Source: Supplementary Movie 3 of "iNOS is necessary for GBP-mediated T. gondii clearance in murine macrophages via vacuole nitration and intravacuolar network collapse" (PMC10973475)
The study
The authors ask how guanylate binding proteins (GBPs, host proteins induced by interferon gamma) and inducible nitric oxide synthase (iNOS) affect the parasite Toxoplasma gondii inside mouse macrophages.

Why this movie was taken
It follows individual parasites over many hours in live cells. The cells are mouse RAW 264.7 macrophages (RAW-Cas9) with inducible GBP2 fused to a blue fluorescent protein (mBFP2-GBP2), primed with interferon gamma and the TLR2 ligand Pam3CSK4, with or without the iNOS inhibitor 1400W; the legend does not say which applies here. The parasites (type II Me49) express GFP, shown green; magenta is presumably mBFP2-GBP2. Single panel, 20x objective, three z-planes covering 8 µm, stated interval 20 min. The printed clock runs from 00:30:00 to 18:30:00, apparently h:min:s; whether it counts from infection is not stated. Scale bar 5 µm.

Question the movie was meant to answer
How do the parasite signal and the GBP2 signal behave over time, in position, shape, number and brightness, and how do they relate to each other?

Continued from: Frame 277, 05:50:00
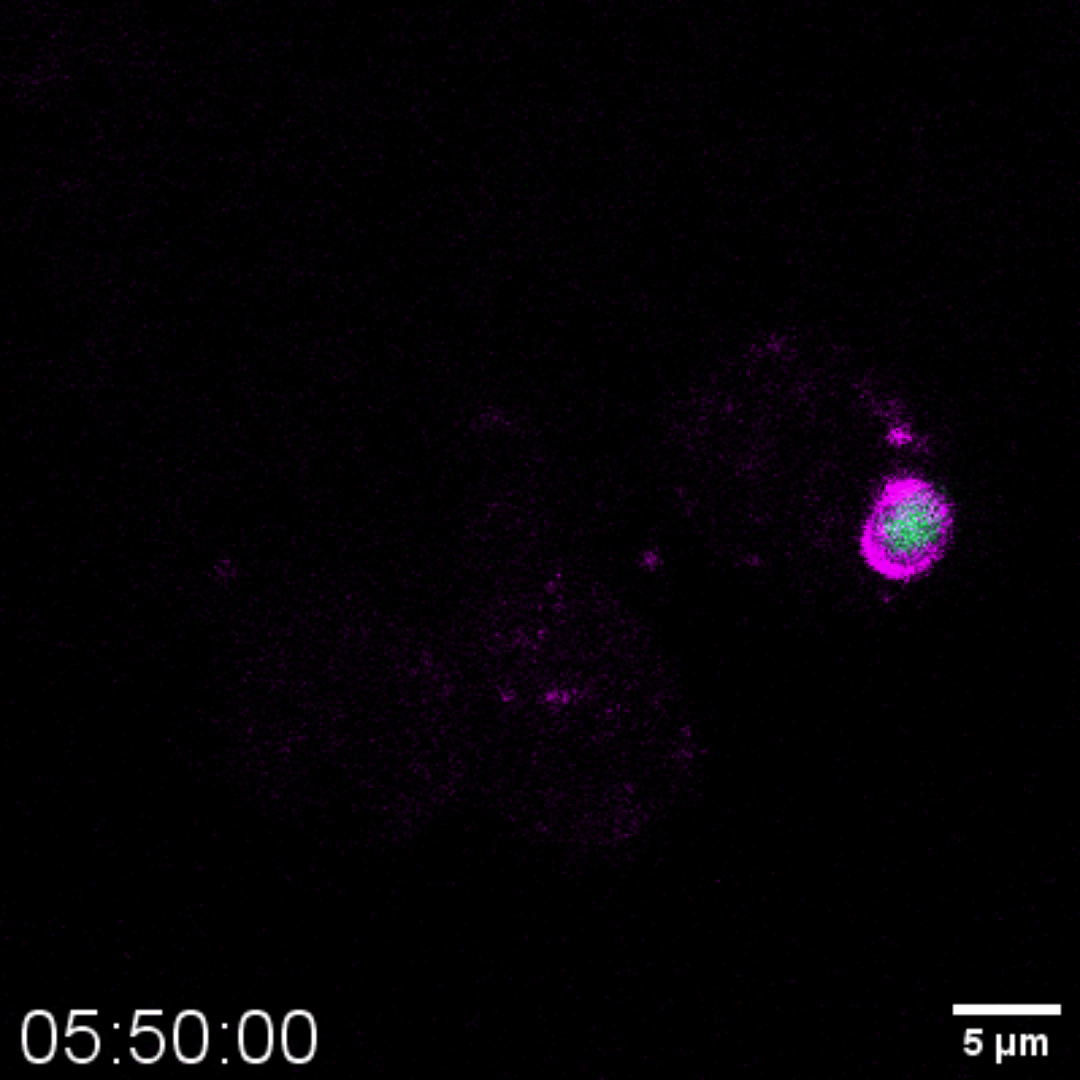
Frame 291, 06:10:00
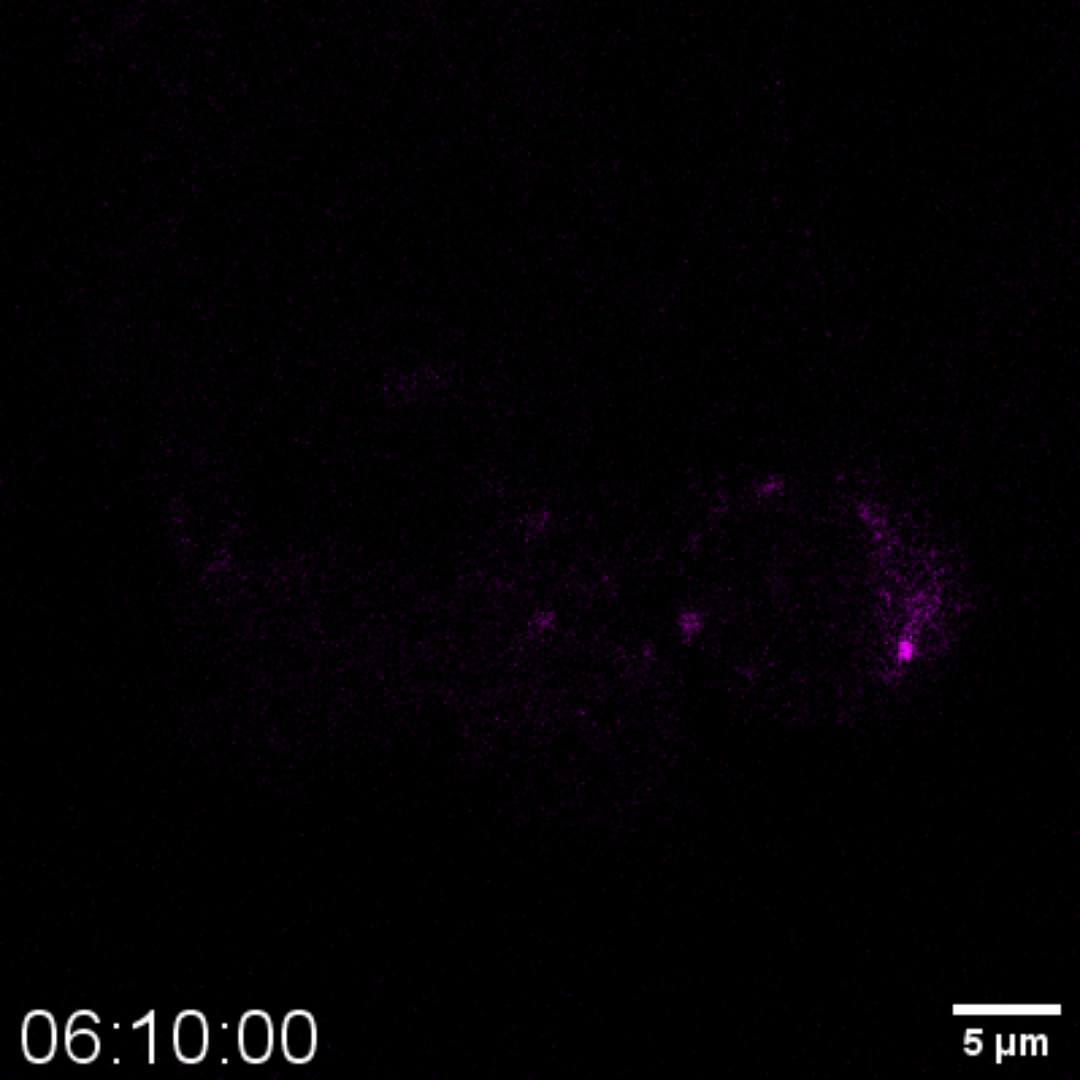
The coated parasite is no longer detectable in the macrophage. Over 20 minutes both the dense GBP2 shell and the parasite's GFP have gone, leaving only a diffuse GBP2 patch and a roughly 1 µm spot along the same side of the cell; even brightened, the frame shows no GFP body.

The host itself is still there, with faint cytoplasmic GBP2 and puncta around a dark, probably nuclear region. It and its neighbours keep similar dim signal, so a general loss of GBP2 detection is unlikely.

Because shell and contents vanished together, the complex probably moved out of the imaged planes, perhaps as the cell shifted by about 6 µm; the patch may be its out-of-focus light. The vacuole could instead have collapsed and released its contents, or been expelled. Neither signal visibly spreads through the host, but dilution could hide that. The 05:50 fade fits early focal drift or declining integrity, so parasite death is not established.

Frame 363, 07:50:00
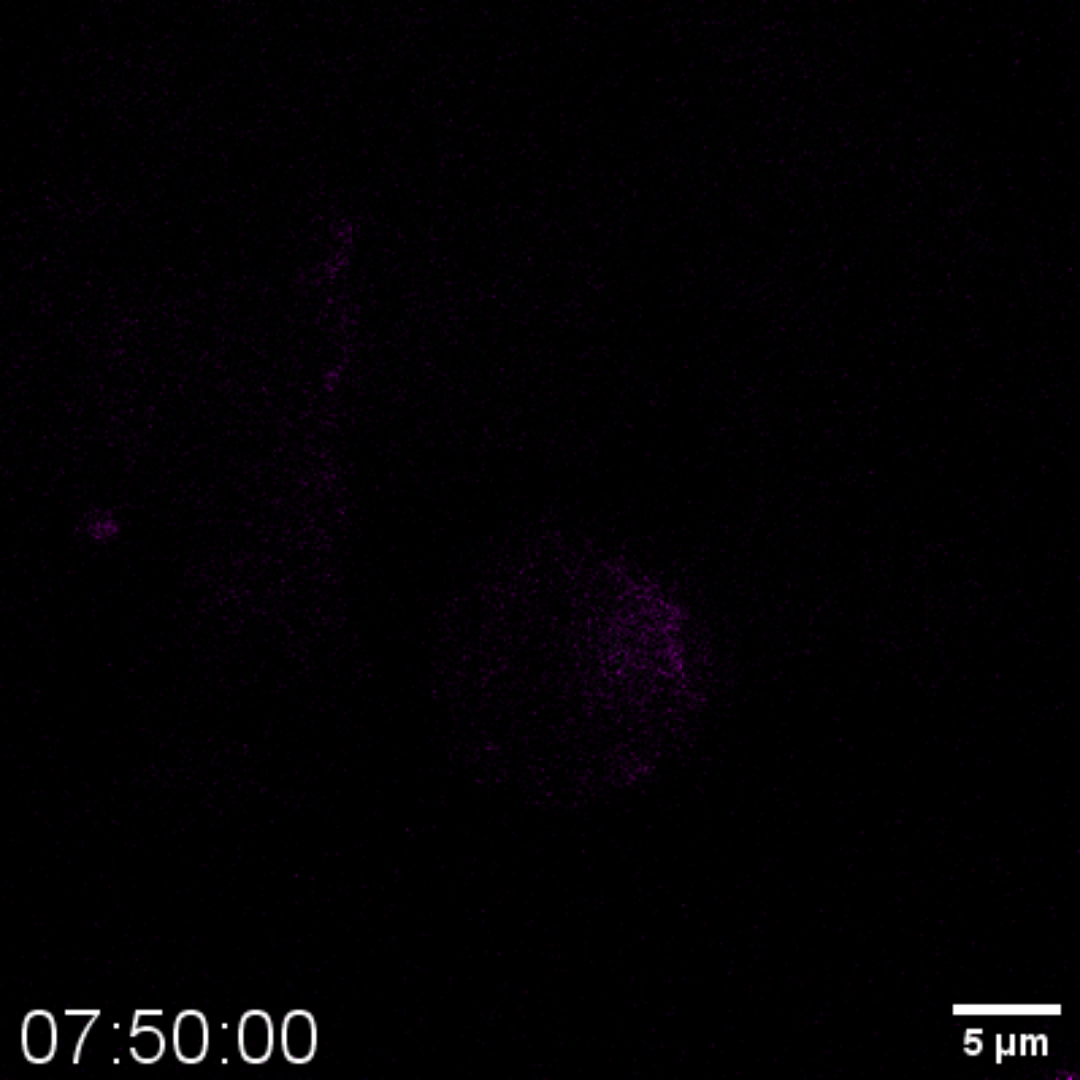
The macrophage still holds a localised pool of GBP2 more than 100 minutes after the sharp coat disappeared. One hazy patch, roughly 4–6 µm across, stays on one side of the cell, swings around its edge by 07:10 and back by 07:50, and brightens and dims without a steady decline. A pool simply dispersing into the cytoplasm would be expected to fade, so this is more likely the coated vacuole or its GBP2-rich remnant, seen from above or below focus. That makes expulsion, which I left open at 06:10, less likely.

The parasite's GFP is not wholly absent. At 07:10, when the patch is brightest, a very faint GFP signal about 4 µm across lies within 1 µm of it, and weaker traces accompany the patch at 07:30 and 07:50. A coated parasite blurred by distance from the focal planes would give both signals together, so neither loss of GFP nor parasite death can be read from this interval.

The host itself persists as a rounded cell about 13 µm wide that has moved roughly 12 µm, while its neighbour has stretched and separated from it. Neither shows a new coat.

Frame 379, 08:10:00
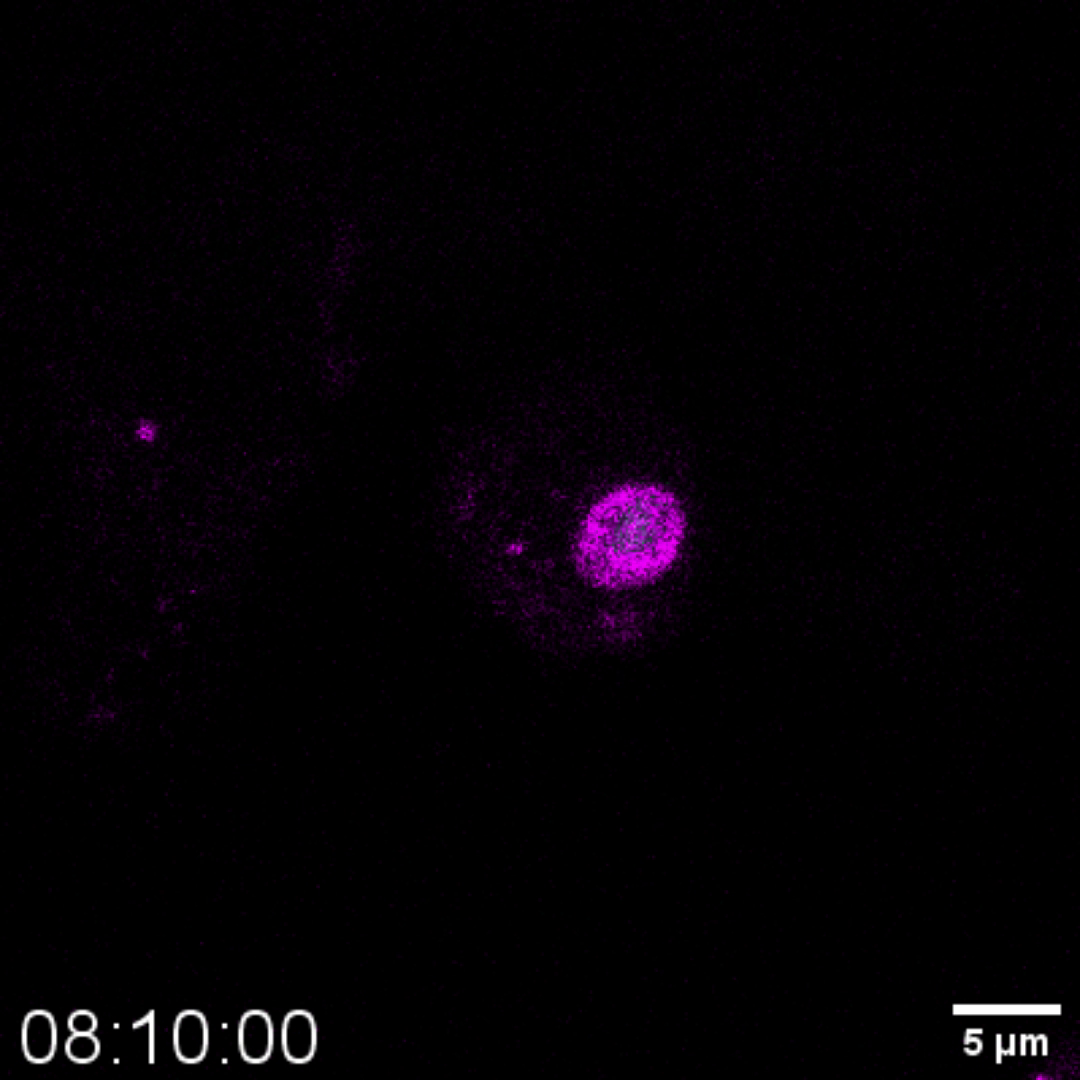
The macrophage has kept its GBP2-coated vacuole all along. A dense, nearly closed GBP2 body about 5 µm across is back in sharp focus, on the same side of the cell as the hazy patch at 07:50. Building a coat this thick from scratch in 20 minutes is possible, as it was at first, but the matching size and place make a return to the imaged planes likelier. This argues against the collapse or expulsion I left open at 06:10.

The parasite inside shows only a faint GFP trace about 2 µm wide, in a core where GBP2 is somewhat thinner than at the rim. A sharp shell around dim GFP is the same picture as at 01:30, when the GFP returned within 20 minutes, so the imaged planes may again cut mostly through the coat above or below the parasite. Loss of GFP through leakage or degradation would also fit, and a single frame cannot separate them. No second body is resolved.

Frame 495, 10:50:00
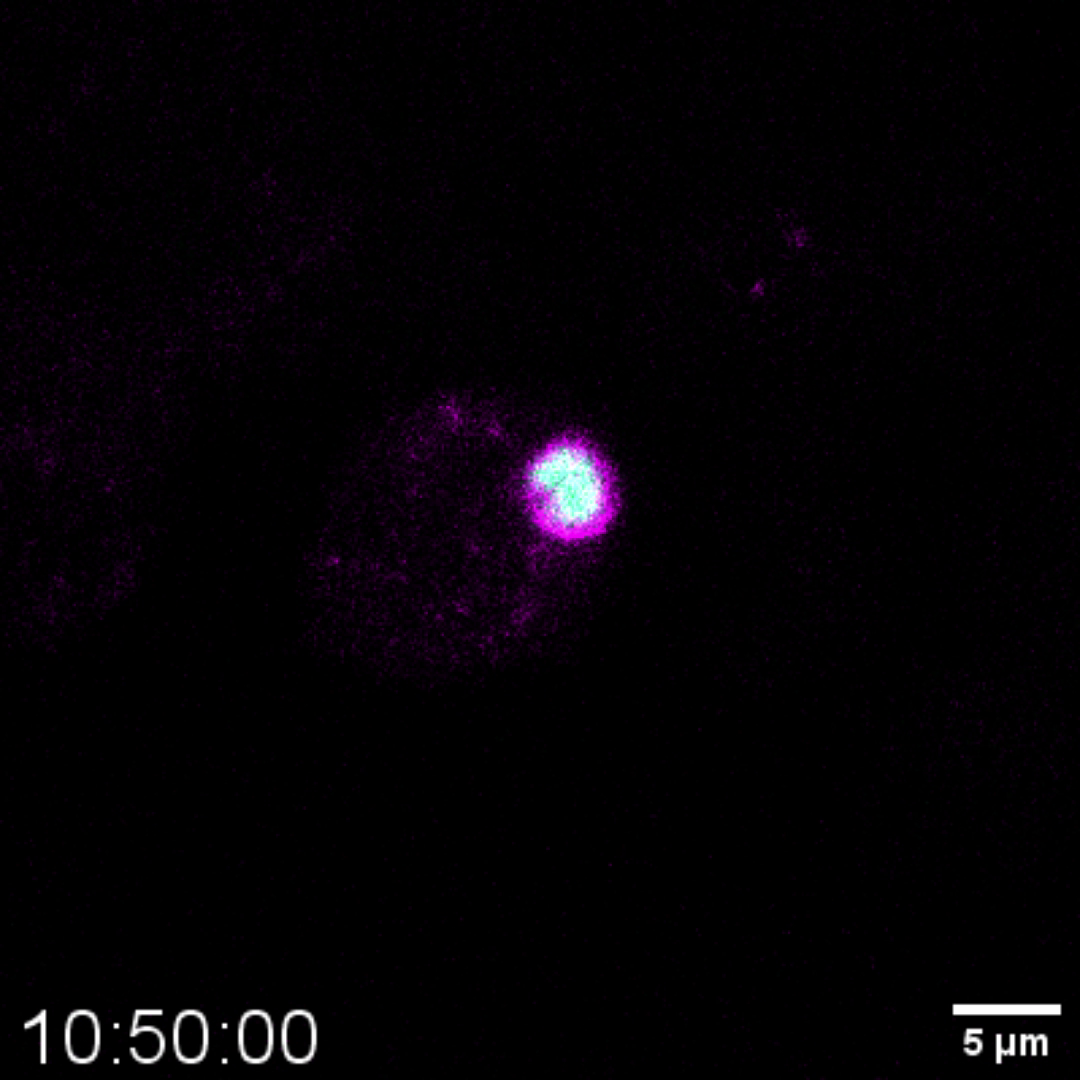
The macrophage still holds a GFP-bright parasite. Strong GFP is visible from 08:30, dims at 10:10, when GBP2 also weakens, stays low at 10:30 and is strong again at 10:50. Such reversals fit depth changes better than leakage, and they make loss of contents at 05:50 or 08:10 unlikely. Retained GFP suggests the parasite's own membrane is largely intact, but does not prove viability.

GBP2 stays on the vacuole for hours but does not visibly clear it. From about 09:10 to 10:10 the coat is thickest toward the cell edge and thin toward the interior, the reverse of its earlier orientation, so the vacuole has probably rotated or its coat has been remodelled. GBP2 also overlaps the GFP body, so entry remains unresolved.

A two-part outline recurs: at 10:30 a fainter GFP lobe lies beside a brighter one, and by 10:50 the GFP body is deeply notched, with GBP2 in the indentation. Two unresolved daughters or one bent parasite would fit. The GBP2-bounded area rises from about 21–22 µm² near 09:00 to about 26 µm² at 10:10 but is back near 19 µm² at 10:50, so there is no lasting growth.

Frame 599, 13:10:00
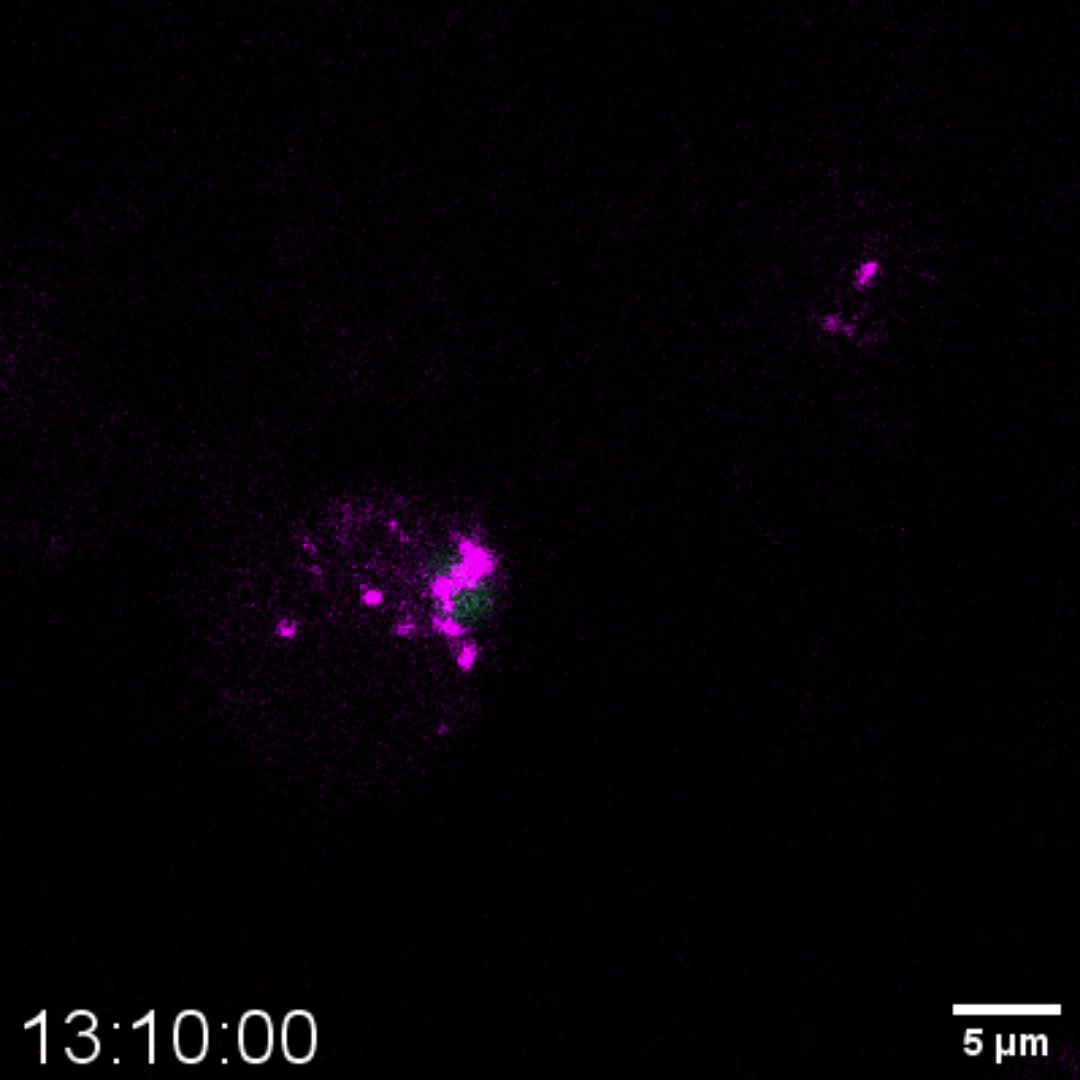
The macrophage's GBP2 coat breaks up and leaves the parasite partly bare. The shell is closed until 11:30, when small buds appear on its interior side. By 11:50 GBP2 has left much of the outer face and gathered in clumps, and by 12:10 a bright GFP body, about 4–5 µm long, is largely bare between GBP2 patches. The coat may be shed as vesicles or clumps while the parasite stays whole; in another movie of this study the authors label similar clumps beside a GFP-bright parasite "Shed". Tearing of the vacuole membrane is the alternative, and in other cells a torn vacuole leaves the parasite permeable within 20–40 minutes (PMC2629126). The GBP2-poor core also suggests that most earlier overlap was coat above and below the parasite, not entry.

The parasite's GFP dims at 12:30, is bright again at 12:50 as a lobed body, about an hour after the coat opened, and by 13:10 is reduced to two faint patches among sharp GBP2 clumps and scattered puncta. Leakage, degradation or acid quenching of GFP after lysosomal fusion could explain the last fade, but earlier fades reversed and a move out of focus remains possible. In the study's example of a killed parasite, GBP2 condenses into one solid body as GFP disappears, which is not what happens here. Puncta also brighten in a distant neighbour, so not all need come from the coat.

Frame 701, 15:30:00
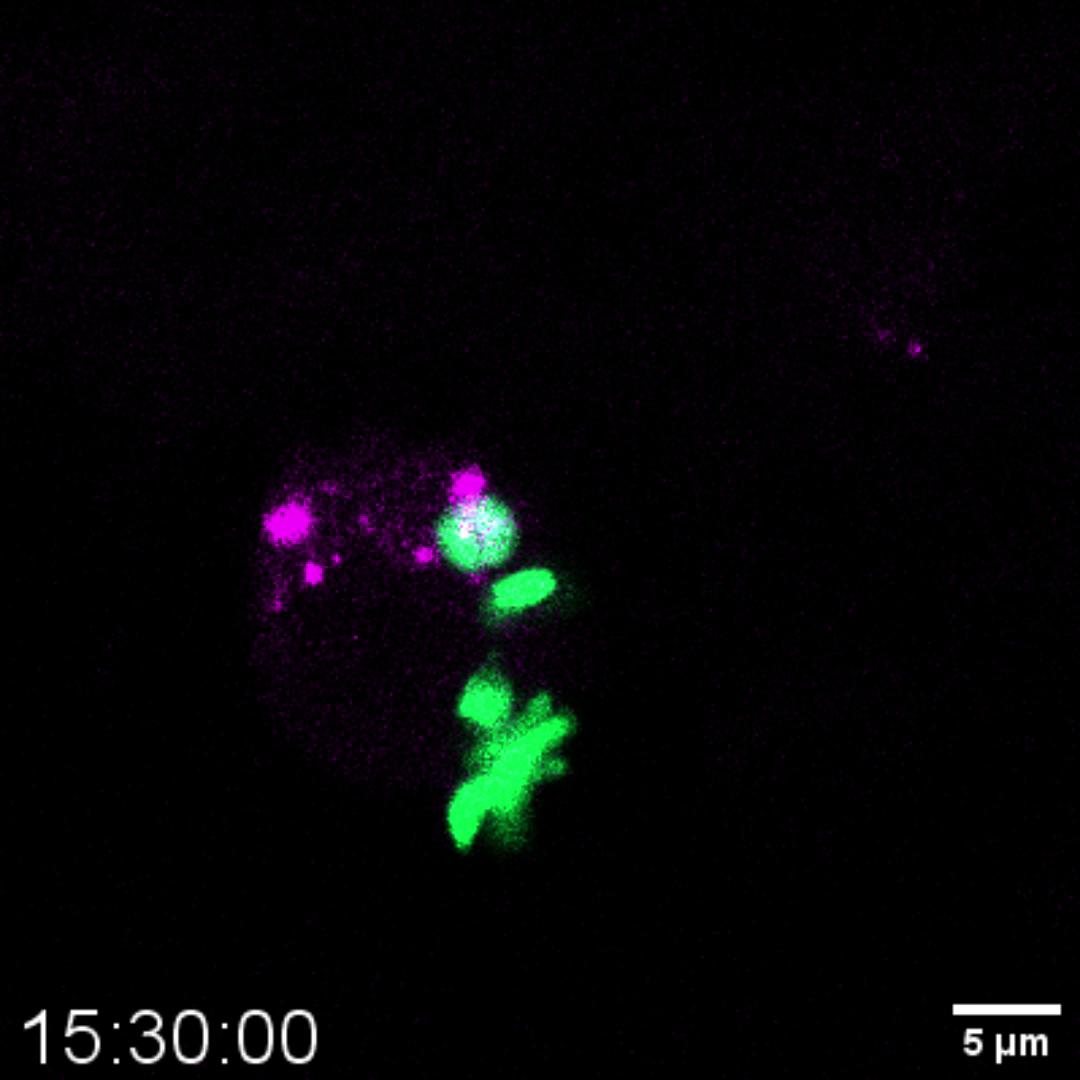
The GBP2-marked vacuole still holds GFP-positive parasite material after its coat has broken up. GFP is nearly undetectable at 13:30–13:50, where two faint patches flank the main GBP2 column, then returns from 14:10. Recovery more than two hours after the coat opened argues against permeabilisation of the parasite, since it could not easily regain leaked GFP. At 14:50 the GFP body, about 4.5 µm long, is divided by a dark band with GBP2 along part of it, which fits two parasites pressed together with GBP2 between them, although a fold or groove in one parasite remains possible. By 15:30 GFP fills a rounded outline about 3.5–4 µm across, nearly as bright as the uncoated parasites nearby, so swelling or damage is not shown.

GBP2 no longer encloses it as a shell. A cap remains, while a second GBP2 signal overlaps the core, either between parasites, on membrane above or below, or inside. Elsewhere in the host, puncta, one ring-shaped like a vesicle, give way to larger clumps, probably by merging.

A fan of bright parasites reaches the macrophage's edge between 14:30 and 15:10, then spreads into separate bodies by 15:30. They probably multiplied elsewhere and are dispersing after egress; the intact GBP2-marked body argues against it as their source. They carry no GBP2 coat yet, and whether any are inside the macrophage is unclear.

